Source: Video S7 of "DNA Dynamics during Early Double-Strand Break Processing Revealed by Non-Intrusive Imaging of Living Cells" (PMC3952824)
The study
In living haploid budding yeast (Saccharomyces cerevisiae), the authors induce HO endonuclease with galactose to cut the MAT locus on chromosome III, and follow the DNA near the break using fluorescent ParB proteins that form foci on small inserted INT sequences. INT1 (ParB1-mCherry, red) lies 76 bp from the cut site; INT2 (ParB2-GFP, green) lies 3.4 kb from it.

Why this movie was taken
It is an example of the streams used to track INT2. Cells are a yku70 mutant, lacking a Ku complex subunit; the caption labels this the cut, INT1-resected condition, selected by loss of the red focus. Only GFP is filmed, shown in greyscale in one panel: a focus marks INT2, and unbound ParB2-GFP gives background. Spinning-disk confocal, single 2D plane, 50 frames of 200 ms (about 10 s), 30°C. The time after galactose is not given. Caption scale bar 2 µm; the stated 65 nm pixel would make the drawn bar nearer 1 µm, so scale is uncertain.

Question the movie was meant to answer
How does the GFP-tagged locus move over these seconds in a yku70 cell with a cut MAT locus?

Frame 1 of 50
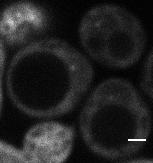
These haploid yeast cells carry an INT2 tag on chromosome III, 3.4 kb from the HO cut site at MAT, and ParB2-GFP loads onto that tag and spreads along neighbouring DNA until it forms a focus. After HO cuts, nucleases normally chew back the 5' strands, exposing the single-stranded DNA used in homology search; Ku binds the ends early and restrains this resection. These cells lack Yku70. By the caption, resection has passed INT1, 76 bp from the break, but the persisting GFP focus suggests that INT2 is still largely double-stranded and ParB-bound. The cut and the INT1 loss cannot be checked in this channel. The movie asks how far that locus wanders over about 10 s.

At the start, the large central cell holds one compact INT2 focus, as expected for a single haploid locus. It sits in the thick crescent of cytoplasm beside a huge vacuole, which excludes ParB2-GFP; the nucleus is probably pressed into that crescent, though no marker shows its envelope. The upper-right neighbour has a fainter spot, perhaps its own INT2 slightly out of plane. Cells differ strongly in diffuse signal, probably reflecting uneven ParB2-GFP levels, although autofluorescence of unhealthy cells could contribute to the brightest. One frame says nothing yet about mobility.

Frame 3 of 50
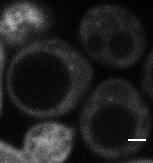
The INT2 locus jiggles as chromatin does on this timescale: thermal and ATP-dependent agitation buffets the chromosome, while its polymer linkage and the nuclear boundary resist. Over 0.4 s in the central cell, the focus makes a small step toward the vacuole, roughly 0.1 to 0.2 µm given the uncertain scale, while the vacuole edge and cell outline hold nearly still. The locus therefore moved within the cell, although whole-nucleus movement cannot be excluded and one step cannot show directed motion. In other yeast work, intact loci also shift by about 0.1 µm this fast, so this says nothing specific about the cut or loss of Yku70.

The lower-right cell now shows its own focus above the vacuole, where only a hint was visible at the start. The upper-right spot fades at 0.2 s and returns in nearly the same place. Both loci probably drift through the thin focal plane, since ParB is unlikely to disassemble and reload so quickly, but noise contributes for such dim spots.

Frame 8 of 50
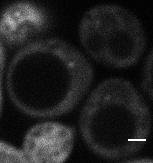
The INT2 locus in the central cell keeps exploring in uneven steps, as expected of a chromosome segment agitated by its surroundings but held by the rest of the polymer. Over about 0.4 s it slides along the vacuole side of the crescent by roughly 0.2 to 0.35 µm, given the uncertain scale, then stays near the new site for 0.6 s with only small sideways jitter. The pause could reflect elastic pull from neighbouring chromatin or simply chance; so few steps cannot separate confinement from a random walk. Its focus also looks brighter at the end, probably because the locus moved closer to the focal plane rather than because more ParB2-GFP loaded in a second.

The lower-right cell's locus dims, then reappears shifted by a similar distance, away from its own vacuole, while both cells' vacuoles hold nearly still. Stage drift therefore cannot explain both paths, although nuclear movement or rotation within each cell still could. The upper-right spot weakens for most of this second but stays above its cell's background near the same site, and is clearer again at the end, so ParB probably remains bound there.

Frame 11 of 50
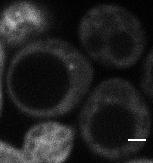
The INT2 locus in the central cell leaves its resting site and heads back the way it came, so the earlier pause did not mark a lasting anchor. It holds for about 0.2 s, then makes two steps along the vacuole margin, a larger one and a small one, totalling roughly 0.15 to 0.25 µm given the uncertain scale. They undo more than half of the previous second's slide. A tethered segment being pulled back would do this, but random agitation gives such short runs by chance, so they need no motor or directed homology search. The focus ends brighter and more compact, probably because the locus moved less during that exposure or sits nearer the focal plane, rather than because chromatin condensed.

The lower-right cell's locus steps toward its vacuole, then stays near that position while dimming. The upper-right spot stays visible for about 0.4 s near its old site, strengthening slightly, and then fades. Its stable position supports movement in depth over loss of ParB, though noise still limits both tracks.

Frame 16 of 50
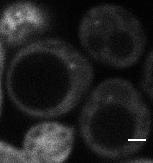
The INT2 locus in the central cell completes its return and then sets out again, as expected when agitation of a chromosome segment is opposed by the pull of the attached chromatin. It first edges away for 0.2 s, then steps back by roughly 0.13 to 0.22 µm, given the uncertain scale, which brings it beside the vacuole close to where it sat in the first half second. It stays there within about 0.05 µm for 0.4 s, and in the last 0.2 s jumps outward again by a similar distance. The locus has thus gone out along the vacuole margin and come back in about 2.4 s, which argues against sustained directed travel, but one such cycle is too little to measure a confinement radius. The focus softens at times, probably from motion during the exposure or a small shift in depth.

The lower-right locus has moved back away from its vacuole, reversing its earlier step. The upper-right spot reappears at 0.4 s, fades, and is back near the same site by 1 s. ParB probably stays bound while that locus moves through the focal plane.

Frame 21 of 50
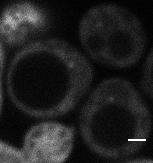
The INT2 locus in the central cell goes back to the place where it rested between about 0.8 and 1.6 s, and settles again. Its focus slips along the vacuole margin by about 0.1 to 0.2 µm during the first 0.4 s, given the uncertain scale, then stays within roughly 0.1 µm for 0.6 s. So far it has alternated between two neighbouring sites along the margin, 0.15 to 0.3 µm apart. A segment joined to long flanking chromatin can revisit positions like this by elastic pull, but two favoured contacts or chance would look the same. The remaining wobble is small yet larger than a focus this bright should show from noise alone, so the locus is quiet, not fixed. Earlier pauses ended within a second.

The lower-right cell's locus behaves differently: it changes little at first, dims at 0.6 s, then sharpens with a small step in the last 0.2 s. The two loci therefore move out of step, probably because each responds to agitation within its own nucleus. The upper-right spot fades, returns as a compact spot at 0.8 s near its old site, and is weaker again at the end; its path is unreliable.

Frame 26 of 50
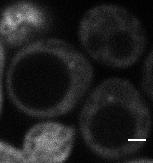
The INT2 locus in the central cell extends its quiet spell to about 1.6 s, longer than its earlier pauses, with wobble of only about 0.05 to 0.1 µm given the uncertain scale. The attached chromatin may be holding it near a preferred position between rarer, larger excursions. A transient contact, perhaps with the nuclear envelope, could look the same, and so could chance. A cut, resecting end in a yku70 cell is therefore not in constant large-scale motion, although without an uncut control this cannot be tied to Ku loss. The focus softens at the end, probably from a small shift in depth.

The lower-right cell's locus vanishes for about 0.4 s, returns faintly within roughly 0.15 µm of its old site, then sharpens. Its neighbour's focus stays visible meanwhile, so a field-wide focus change is unlikely; the locus, or its nucleus, probably moved in depth with ParB still bound. The upper-right spot persists weakly at first, then is lost in the background.

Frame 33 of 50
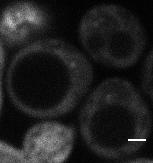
The INT2 locus in the central cell stays on a short leash, its quiet spell now stretching to about 3 s. Its focus wobbles, sidestepping toward the vacuole and back by roughly 0.1 to 0.2 µm given the uncertain scale, and ends within about 0.1 µm of where this interval began. In other yeast work, chromatin behaves much like an elastic polymer: neighbouring segments pull a displaced locus back, so its spread grows ever more slowly with time. That could account for the quiet without an anchor, though a transient contact remains possible. The focus nearly fades after about 1 s, then returns in place, probably after a small excursion in depth with ParB still bound.

The lower-right locus roams further. It edges toward its vacuole while dimming, is almost lost, then reappears roughly 0.25 to 0.5 µm away, on the side away from the vacuole. Locus motion and nuclear rotation could both contribute. The upper-right cell shows only an intermittent weak spot, too uncertain to track.

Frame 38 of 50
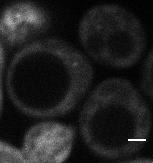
The INT2 locus in the central cell makes a wider swing, ending the quiet spell of roughly 3 s. Its focus first sits about 0.1 to 0.2 µm closer to the vacuole for 0.4 s, then crosses back in three successive steps over 0.6 s, covering roughly 0.2 to 0.4 µm given the uncertain scale, and ends on the side away from the vacuole while the vacuole edge barely moves. This weakens the idea of lasting attachment, though a brief contact could have released. Elastic pull from attached chromatin could explain the return, and random agitation the overshoot; three steps in one direction do not require active transport. Nuclear movement could also contribute.

The lower-right locus dims, then sharpens about 0.15 to 0.3 µm nearer its vacuole, partly reversing its earlier jump, before its focus dissolves into the background in the last 0.2 s. It probably left the focal plane with ParB still bound. The upper-right spot remains too weak to track.

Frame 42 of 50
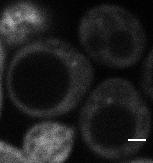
The INT2 locus in the central cell comes back only part of the way from its wide swing and then heads outward again. It holds for 0.2 s while its focus dims, steps about 0.15 to 0.25 µm toward the vacuole, then moves away again by roughly 0.1 µm over 0.4 s, given the uncertain scale. It ends within roughly 0.1 µm of where the interval began, with the vacuole edge nearly still, and still about 0.15 to 0.3 µm farther from the vacuole than its site during the quiet spell. The backward step fits elastic pull from attached chromatin, but a purely random walk gives such steps too. The incomplete return suggests that the locus, or its nucleus, now sits around a new position.

The lower-right locus returns within 0.2 s of vanishing, too soon for ParB to have plausibly rebuilt a focus, which supports movement in depth. Its focus is elongated for about 0.6 s, then becomes compact, while wandering only about 0.1 to 0.2 µm. Motion during each exposure probably stretches it; brief extension of the ParB-coated chromatin or noise could look alike. The upper-right locus cannot be followed.

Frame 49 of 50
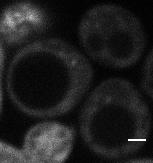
The INT2 locus in the central cell travels to its farthest point from the vacuole and then partly returns. Its focus moves outward by about 0.15 to 0.3 µm over 0.6 s, given the uncertain scale, continuing the outward movement that began after the last backward step; in all it has moved out by 0.25 to 0.4 µm in a second. It comes back toward the vacuole by a similar amount over the next 0.4 s, then wobbles by 0.1 µm or so. Reversal fits agitation opposed by attached chromatin, and a run of several outward steps does not need a motor. The cells themselves drift by less than about 0.01 µm, so this is motion within the cell, though the nucleus could carry the locus. The locus does not go back to its quiet-spell site, so any region that confines it must be at least this wide or be moving itself. One short track cannot reveal an effect of the cut or of losing Yku70.

The lower-right locus wanders little. Its focus becomes elongated again, changes orientation within 0.2 s, then fades to a diffuse spot. Such rapid change fits motion during exposure followed by a shift in depth, with ParB probably still bound, although noise or two unresolved sister copies could also stretch it. The upper-right locus remains untrackable.

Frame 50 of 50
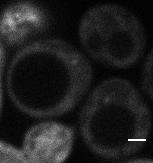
The INT2 locus in the central cell ends the movie still jiggling: in this last 0.2 s its focus shifts about 0.1 µm, a typical single step for this locus, and softens slightly. The lower-right locus sharpens from a diffuse glow into a compact spot within roughly 0.1 to 0.15 µm of its last position. That is probably too fast for ParB to reload, so the locus more likely returned to focus or moved less during the exposure. The upper-right locus remains undetectable.

Over about 10 s, then, the central INT2 locus alternates quiet spells with swings of a few tenths of a micrometre. Many swings reverse, as expected of agitated chromatin restrained by its attached polymer, yet the locus ends about 0.35 to 0.65 µm from where it started, displaced about as much away from the vacuole as along its margin. The cells stay in place, so this slow relocation happens inside the cell; the locus may wander within its nucleus, or the nucleus may roll or shift. Whether resection or loss of Yku70 changes this mobility requires many tracks and comparison with uncut and Ku-proficient cells.

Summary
After HO cuts MAT, resection exposes single-stranded DNA. The persisting ParB2-GFP foci suggest that INT2, 3.4 kb away, remains largely double-stranded. Agitation moves the locus, while attached chromatin and the nuclear boundary probably restrain it. In the central cell, INT2 slides along the vacuole margin by 0.8 s, comes back by 2.4 s, and returns to the outer site by 3.4 s. It then stays mostly within 0.1 to 0.2 µm until about 6.4 s. Next it swings away from the vacuole by 7.4 s, steps partly back at 7.8 s, reaches its farthest point at 8.8 s and partly returns by 9.2 s, without regaining its quiet site. Comparing the first and last second, the locus has moved about 0.35 to 0.55 µm, in equal parts along the margin and away from it, while the cells stay in place. The lower-right locus wanders out of step with it and fades intermittently. The upper-right spot is visible on and off for about 4.5 s, then mostly lost. Cell size favours the smaller distances: a 2 µm bar would make the central cell over 9 µm wide, large for a haploid.

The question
Partly answered. The locus moves in irregular steps, typically about 0.1 µm per 0.2 s, with quiet spells, reversals and a slow net shift. Successive steps are almost uncorrelated, which gives no sign of directed transport. Frames 1 to 16 show the out-and-back movement, frames 18 to 33 the quiet spell, frames 34 to 47 the swings away from the vacuole, and frame 50 the net shift. The track does not establish a confinement radius or separate locus movement from nuclear movement. In the same study's example movies of a wild-type uncut, a Ku-proficient cut and a yku70 uncut cell, the tagged locus covers a similar typical distance in 1 s, roughly 0.15 to 0.3 µm, and both uncut loci also end displaced. Nothing in this one track is therefore special to the cut or to losing Yku70, although single examples cannot exclude a difference. In other work, cutting MAT enlarged the region explored by a tag 4.4 kb away from 0.67 to 1.1 µm in radius, measured every 30 s about 3 h after induction (PMC12325611); ten seconds of one cell could miss that. Cutting and INT1 loss here come from the caption.

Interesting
First, the central locus moves in two phases: it alternates between two sites along the vacuole margin, stays quiet, then leaves the margin. A released contact, nuclear rolling or chance could explain this. I am confident of the relocation but not its cause; tracking INT2 with nuclear pore and spindle-pole markers would separate these.

Second, both trackable loci lie near the vacuole-facing side of the cytoplasm. Averaged over the movie, a smoother, dimmer zone appears beside each locus, clearest in the lower-right cell between vacuole and cell end; it is probably the nucleus, which would put both loci toward its vacuole side. HO breaks lacking a usable donor relocate to the nuclear periphery in other work (PMC5113167), but the nucleus may simply be pressed there. Confidence is low with two cells; three-dimensional imaging with envelope and vacuole markers, before and after cutting, would test it.

Third, two neighbours have strong diffuse signal without a clear mobile INT2 focus. One contains a small spot among bright patches, and it moves much less than the central locus. It could be a restrained INT2, a ParB aggregate or autofluorescence; elsewhere, excess free ParB2-GFP could mask a focus, or resection could have removed INT2. A viability dye, untagged cells and z-stacks during induction would distinguish these.

